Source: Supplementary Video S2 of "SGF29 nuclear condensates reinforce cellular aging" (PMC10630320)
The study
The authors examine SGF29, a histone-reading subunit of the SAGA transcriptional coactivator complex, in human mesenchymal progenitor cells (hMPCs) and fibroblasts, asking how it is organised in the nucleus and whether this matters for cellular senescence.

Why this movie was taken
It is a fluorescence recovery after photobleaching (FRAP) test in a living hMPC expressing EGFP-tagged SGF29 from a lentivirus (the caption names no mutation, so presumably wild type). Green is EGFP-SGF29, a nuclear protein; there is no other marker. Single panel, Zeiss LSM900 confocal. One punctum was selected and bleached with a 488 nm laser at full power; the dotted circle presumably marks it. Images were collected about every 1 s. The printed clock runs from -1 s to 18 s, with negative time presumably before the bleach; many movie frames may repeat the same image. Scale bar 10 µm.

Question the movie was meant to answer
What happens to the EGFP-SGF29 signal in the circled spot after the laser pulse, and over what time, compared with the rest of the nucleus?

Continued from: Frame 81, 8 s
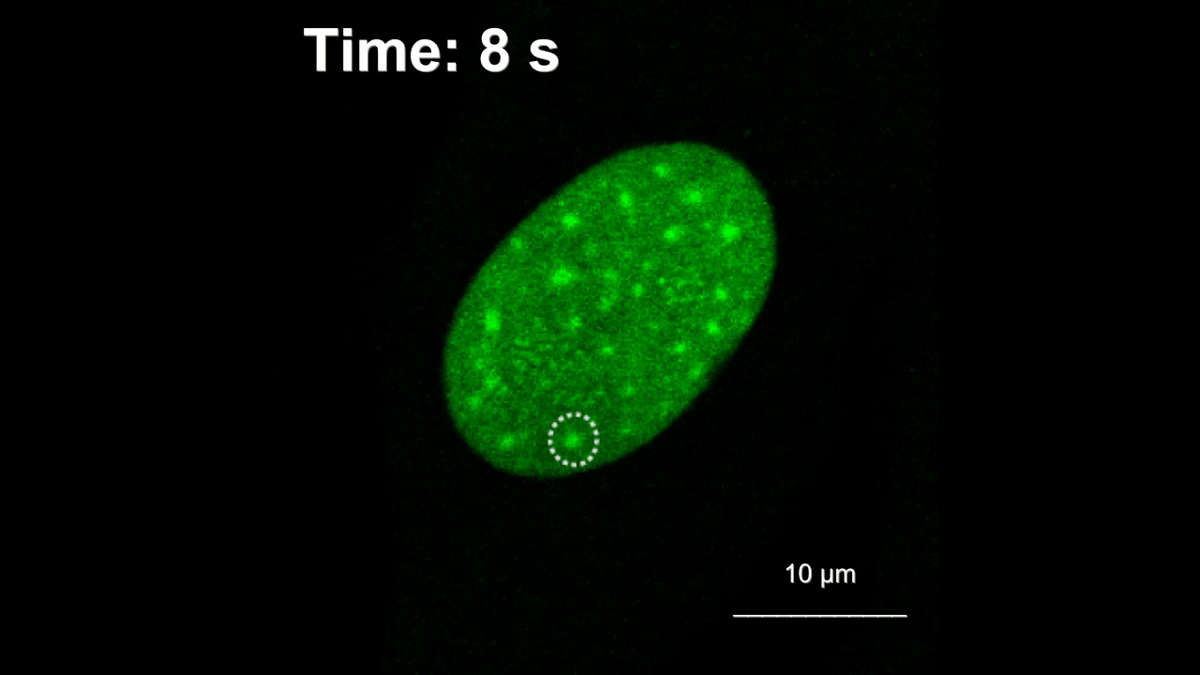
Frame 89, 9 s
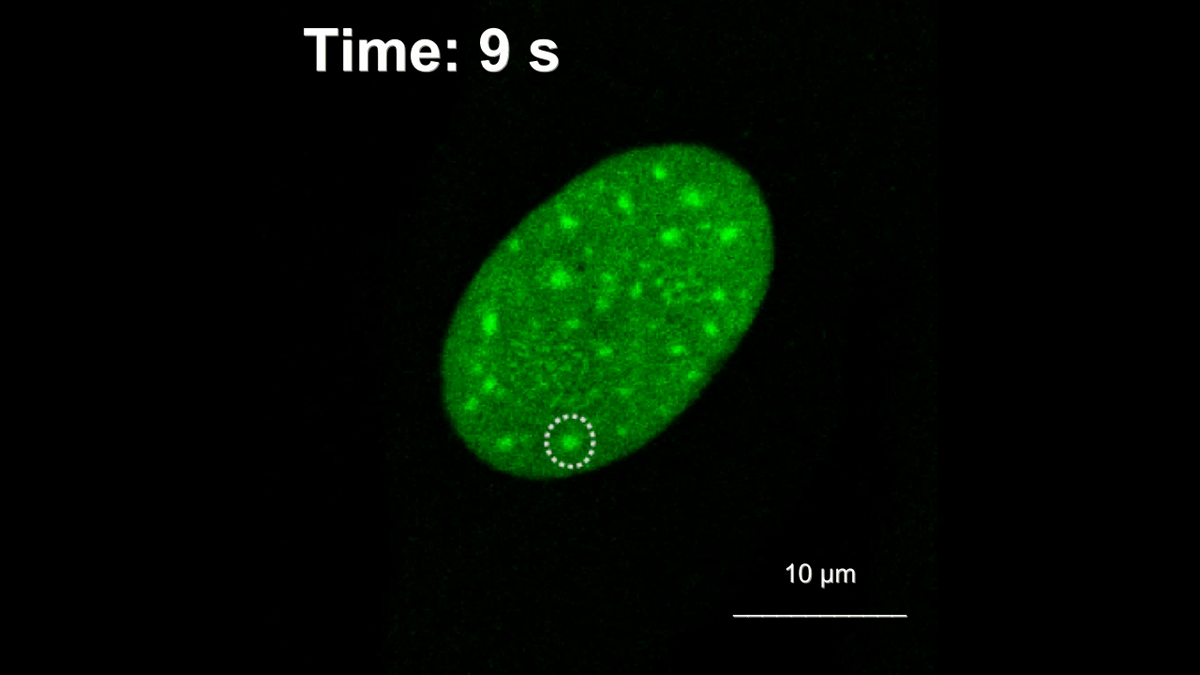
The circled punctum has gained slightly more fluorescent SGF29 since 7 s: in the one new image of this interval its spot is rounder and broader and holds about 79% of its pre-pulse signal relative to the far end, against 75% at 7 s. The step is small, but nothing suggests that recovery has ended. The brightest distant puncta are unchanged within the scatter, so the gap is narrowing mainly because the circled punctum brightens.

The nucleoplasm beside it is still nearly a fifth darker than at the far end and has about 73% of its own earlier level. Fluorescent SGF29 is thus still being delivered across the nucleus, and the punctum, still about 1.8 times brighter than its surroundings, is refilling alongside it. Free EGFP, at 31 µm²/s in U2OS nuclei (PMC5599802), would even out over this 23 µm nucleus in about two seconds; a deficit lasting this long means that the diffuse SGF29 moves much more slowly.

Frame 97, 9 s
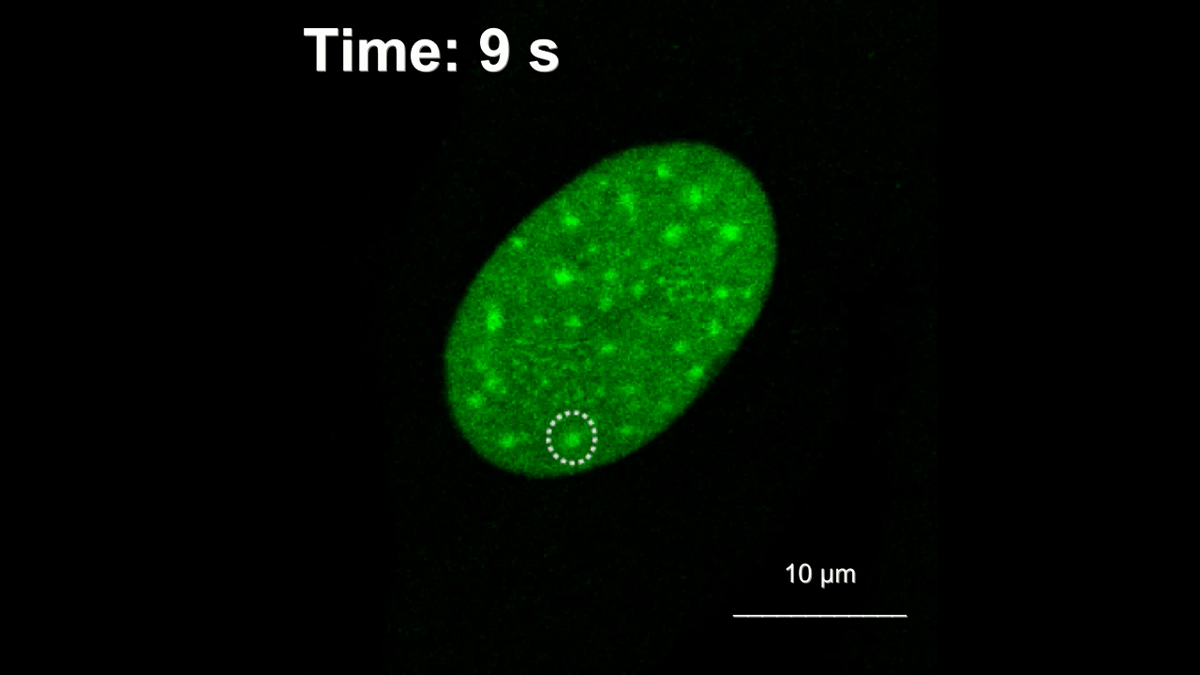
The circled punctum shows no net gain or loss of fluorescent SGF29 in the one new image of this interval, at about 77% of its pre-pulse signal relative to the far end, still short of the brightest distant puncta. A single flat step is within the scatter. The nucleoplasm around it, still about 13% darker than the far end, has not yet levelled, so the nucleus as a whole is not at balance even if the punctum is close to balance with its immediate surroundings.

Even complete exchange would not restore the original brightness, because the pulse permanently darkened part of the nuclear SGF29 pool: in this optical section the nucleus lost about 8% of its total signal across the pulse. The remaining shortfall therefore combines this lost fluorescence with unfinished mixing, and need not be immobile protein. The larger puncta still keep their arrangement, and small changes in individual puncta are no more than expected from image noise.

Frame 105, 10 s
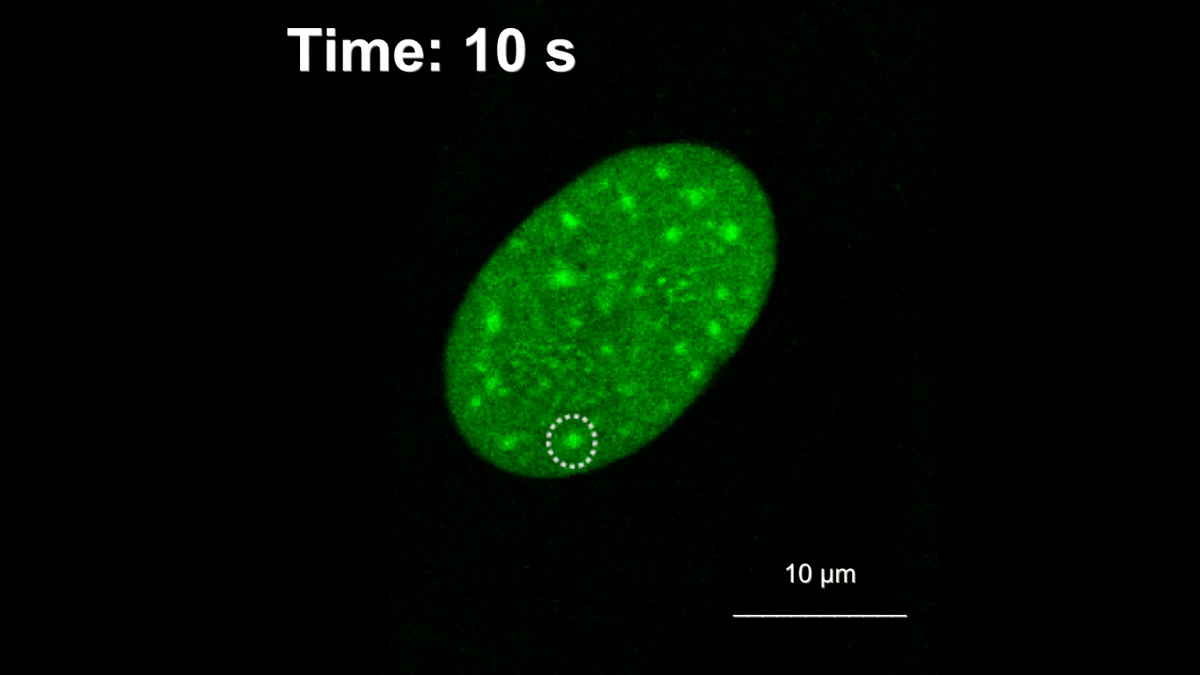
The circled punctum gains more fluorescent SGF29: in the one new image of this interval it is brighter, at about 83% of its pre-pulse signal relative to the far end, and stands out more from the nucleoplasm. The step is larger than the scatter of the last few images, so it fits continued slow recovery. The other large puncta have not brightened, so a general rise in signal is not the cause.

Fine SGF29 specks fill two patches of the nuclear interior. They look different from image to image, but averaging the images before 7 s and comparing them with those since shows nearly the same specks in the same places. Their apparent rearrangement is therefore mostly image noise, not roaming clusters. The patches, slightly granular against a duller background, may be nucleoli, but no marker shows this. The larger puncta also keep their relative positions. All these behave as lasting structures, with the circled one outliving much of the SGF29 it held before the pulse.

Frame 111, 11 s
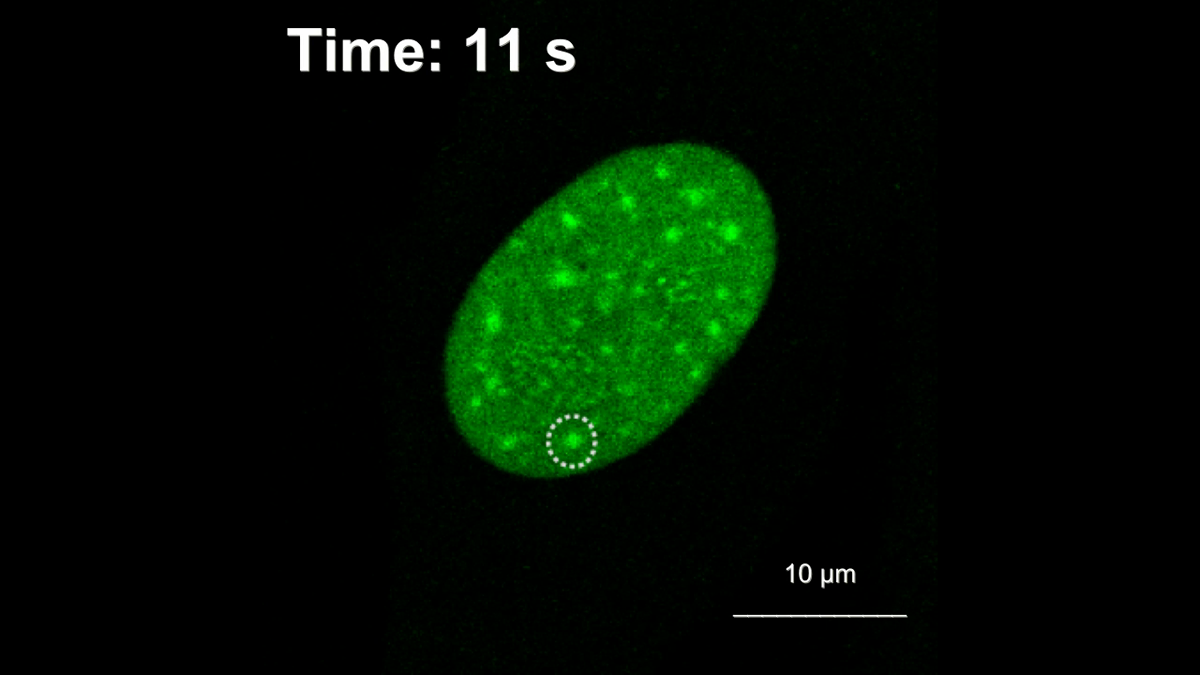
SGF29 has not visibly changed: the clock has moved from 10 s to 11 s, but the nucleus appears to be the same image held on screen, with the circled punctum, the distant controls and even the finest specks all matching. The steady spot is therefore not evidence of a plateau or of balanced exchange, because no new time point has been sampled.

The gain I noted at 10 s still rests on a single image and has not been confirmed as part of a slow tail; the next new image is needed to test it.

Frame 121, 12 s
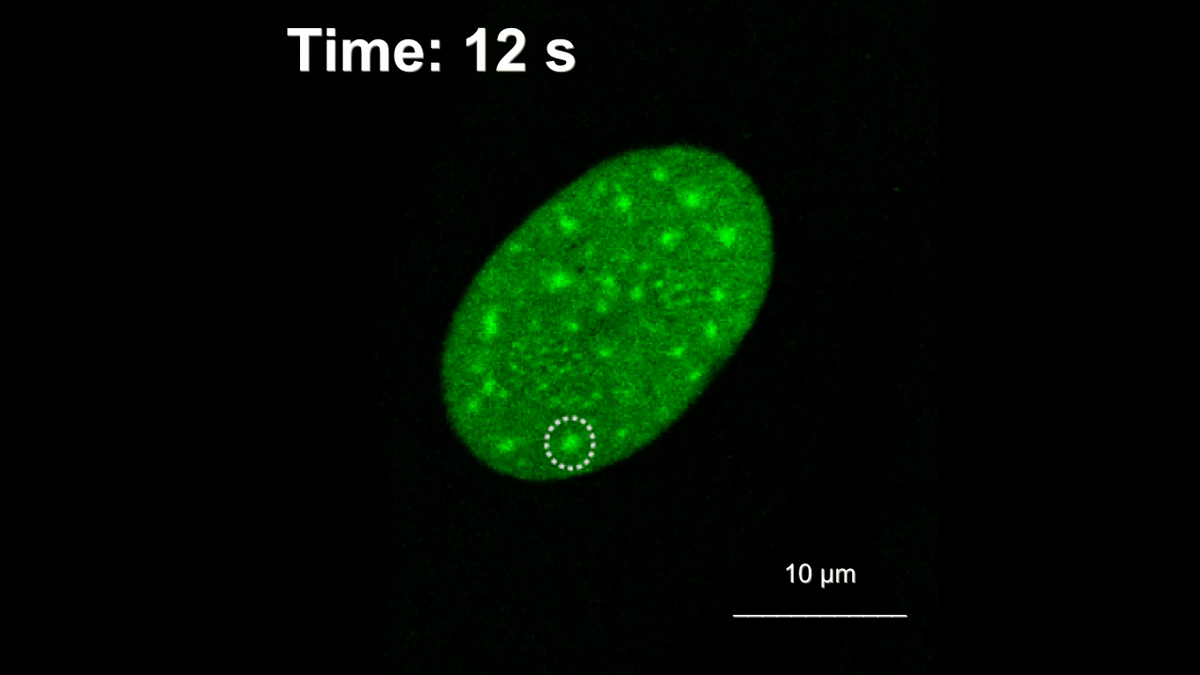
The circled punctum keeps its regained fluorescent SGF29: across two new images it holds about 86% and then 83% of its pre-pulse signal relative to the far end. This confirms the level reached at 10 s as more than a single-image fluctuation, and as a real step above 7 to 9 s. The nucleoplasm beside it is still about 15% darker than the far end, while the contrast between the two remains about 1.8-fold. The punctum is thus probably close to exchange balance with its immediate surroundings, and further recovery waits on slow mixing across the nucleus.

The fine SGF29 specks stay in their two interior patches, and their pattern averaged over earlier images is still present. This supports a lasting fine structure over clusters roaming the nucleus; single specks appear and fade because each image is noisy. The larger puncta keep the same arrangement.

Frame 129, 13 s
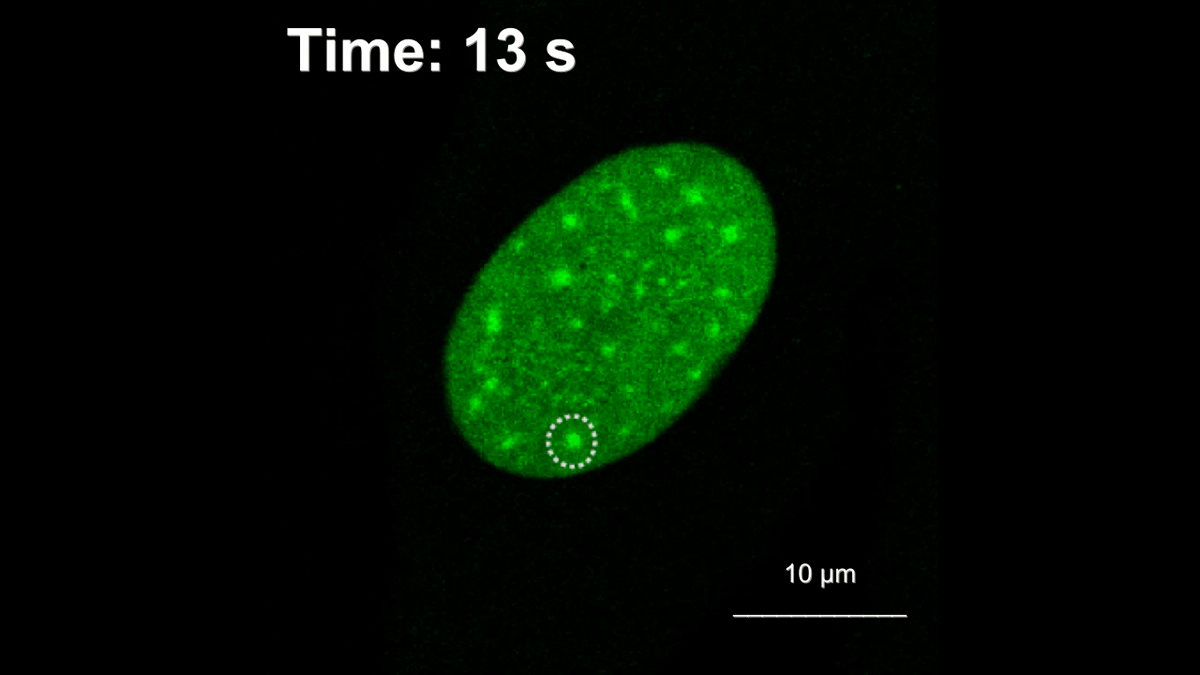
The circled punctum gains more fluorescent SGF29: in the one new image of this interval it is brighter, at about 89% of its pre-pulse signal relative to the far end. It now rivals several large distant puncta, partly because those have faded by a few percent, as expected from bleached SGF29 spreading through the nucleus and from repeated imaging. The signal summed over a wider area around the spot also rises, so the gain is not only a tighter outline. The nucleoplasm beside it has risen too, to about 10% below the far end, so the two are still recovering together.

One far-end punctum looks elongated, with a faint neighbour seeming to join it. It already had this elongated form before the pulse and in the first seconds after it, so fusion in this image is unlikely. The larger puncta and the two patches of fine specks keep their places.

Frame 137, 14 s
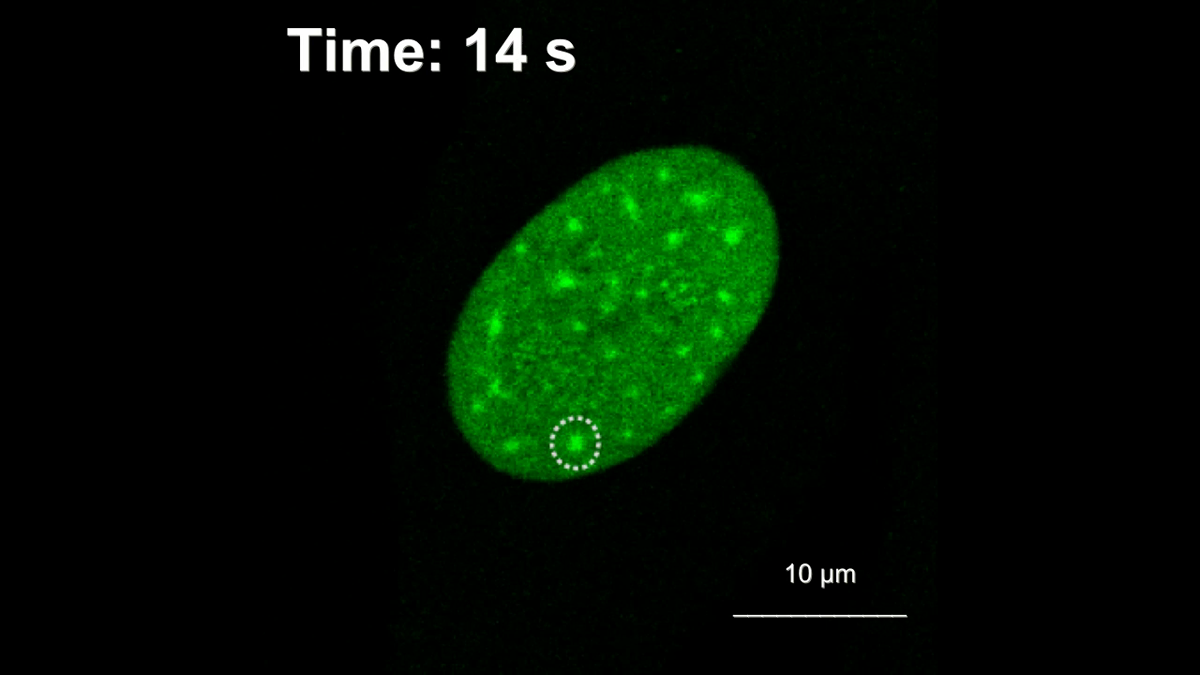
The circled punctum holds its recovered fluorescent SGF29, at about 90% of its pre-pulse signal relative to the far end: in the one new image of this interval its spot is about as bright as before and slightly longer and softer at the edge. The higher level reached at 13 s is therefore maintained, which makes a momentary sharpening of focus an unlikely cause. The nucleoplasm beside it is now about 8% darker than the far end, so both are nearing their final level, with the punctum still about 1.8 times brighter than its surroundings.

The elongated far-end punctum is still elongated and has not begun to round up as a freshly fused liquid droplet might. Since it looked much the same in the first seconds, it is more simply a lasting elongated structure or two adjacent ones. The larger puncta keep their arrangement.

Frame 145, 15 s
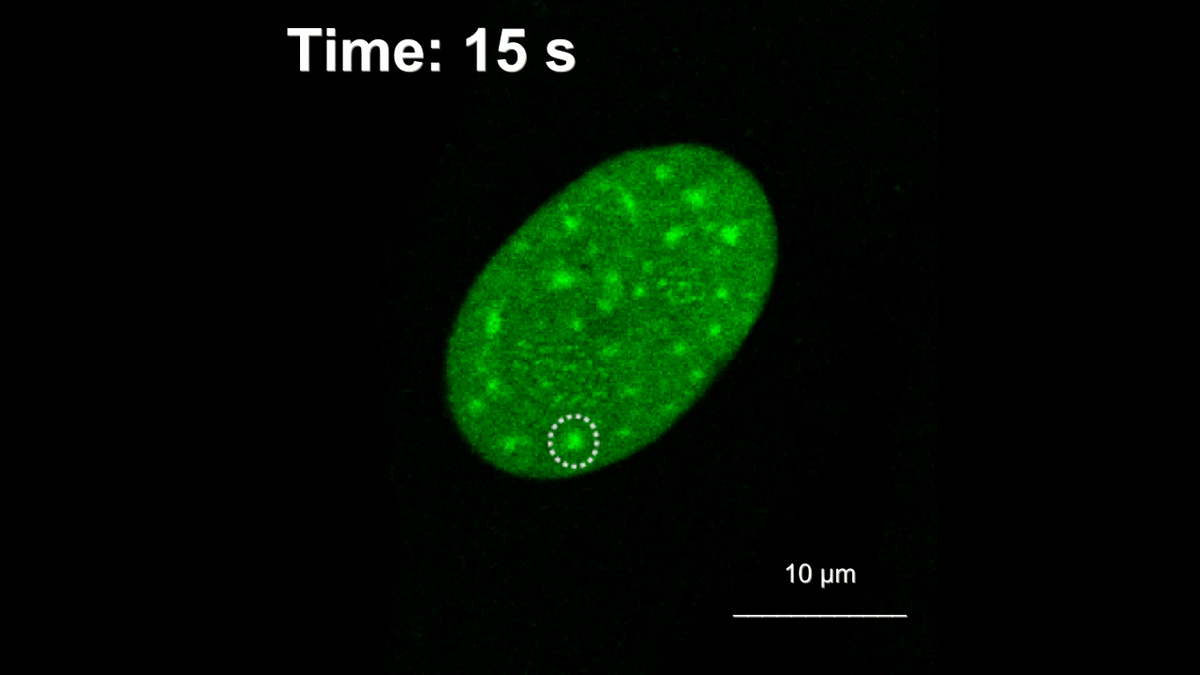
The circled punctum keeps its recovered fluorescent SGF29 without a clear net gain: in the one new image of this interval its spot is rounder and slightly broader, at about the same brightness, near 90% of its pre-pulse signal relative to the far end. The longer outline at 14 s was therefore probably noise, and exchange close to balance with the surrounding nucleoplasm remains the simplest reading.

The elongated far-end punctum has thinned a little but has not rounded up, which gives no support to liquid-like fusion. Two faint interior puncta look bridged into a curved structure, as they did at some earlier times, and one optical section cannot show that they have joined.

Fine SGF29 specks show clearly in the patch between the circled punctum and the nuclear centre. The same specks have been there in earlier images, so this is a lasting texture seen well rather than new cluster assembly. The larger puncta keep their arrangement.

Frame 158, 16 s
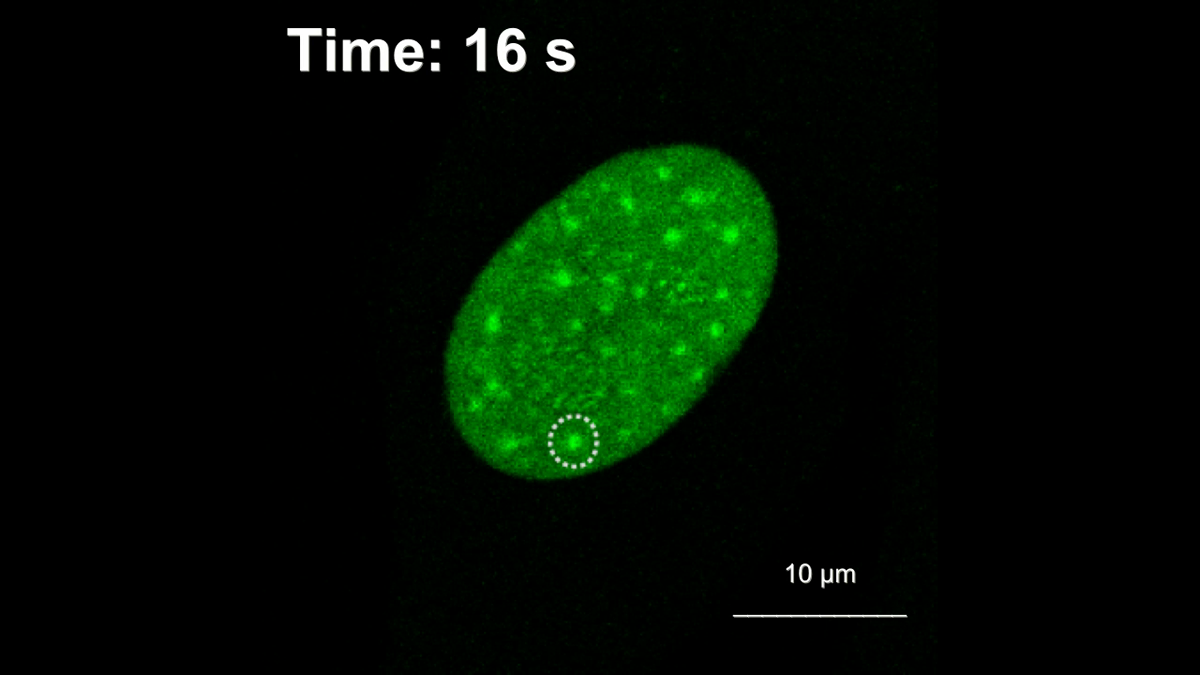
The circled punctum retains its recovered fluorescent SGF29 with no clear net gain: in the one new image of this interval its spot is smaller and tighter, at about the same peak brightness. Loss of SGF29 from its rim is possible, but the punctum has alternated between broad and compact for several seconds without losing signal, so image noise is likelier. Its level, near 89% of the pre-pulse signal relative to the far end, has been steady since 13 s, which fits exchange close to balance.

The elongated far-end punctum is now short and compact. Rounding after fusion would look like this, but it has been seen in both forms before, and the two interior puncta that seemed bridged at 15 s look separate again. Neither apparent joining counts as evidence of liquid behaviour.

The fine SGF29 specks look fainter and form short streaks beside the circled punctum, but their pattern still matches earlier images, so the patch has not dispersed. The larger puncta keep their arrangement.

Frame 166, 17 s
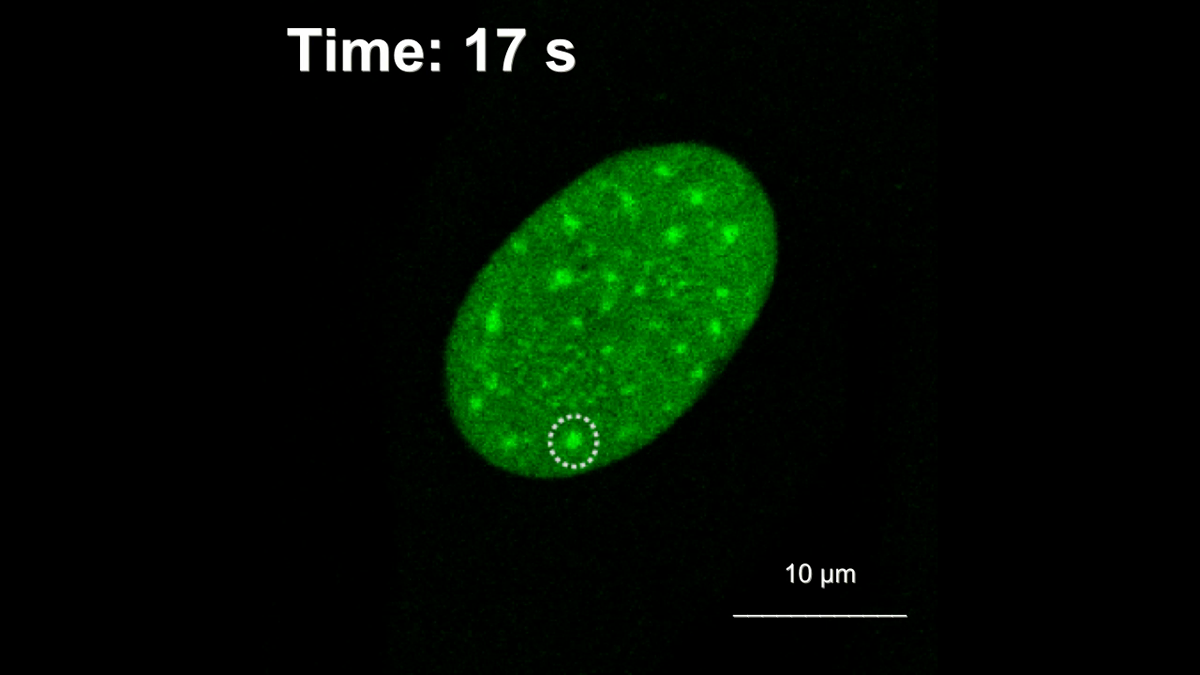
The circled punctum has slightly more fluorescent SGF29: in the one new image of this interval its spot is broader and fuller again, at about 93% of its pre-pulse signal relative to the far end. The compact form at 16 s was therefore not a lasting loss from the rim. Since 7 s, when it stood at 75%, the punctum has kept rising slowly while the nucleoplasm beside it rose from about a fifth below the far end to only 7% below. This slow tail is most simply the nucleus evening out its bleached and fluorescent SGF29; a small, slowly released fraction in the punctum could still be hidden within it.

The distant puncta changed in opposing ways: one at the far end lost its side extension and became compact, while the two interior puncta look partly bridged once more. Such small reversals fit image noise better than fusion. Fine SGF29 specks are clear again in the patch next to the circled punctum, in their earlier places. The larger puncta keep their arrangement.

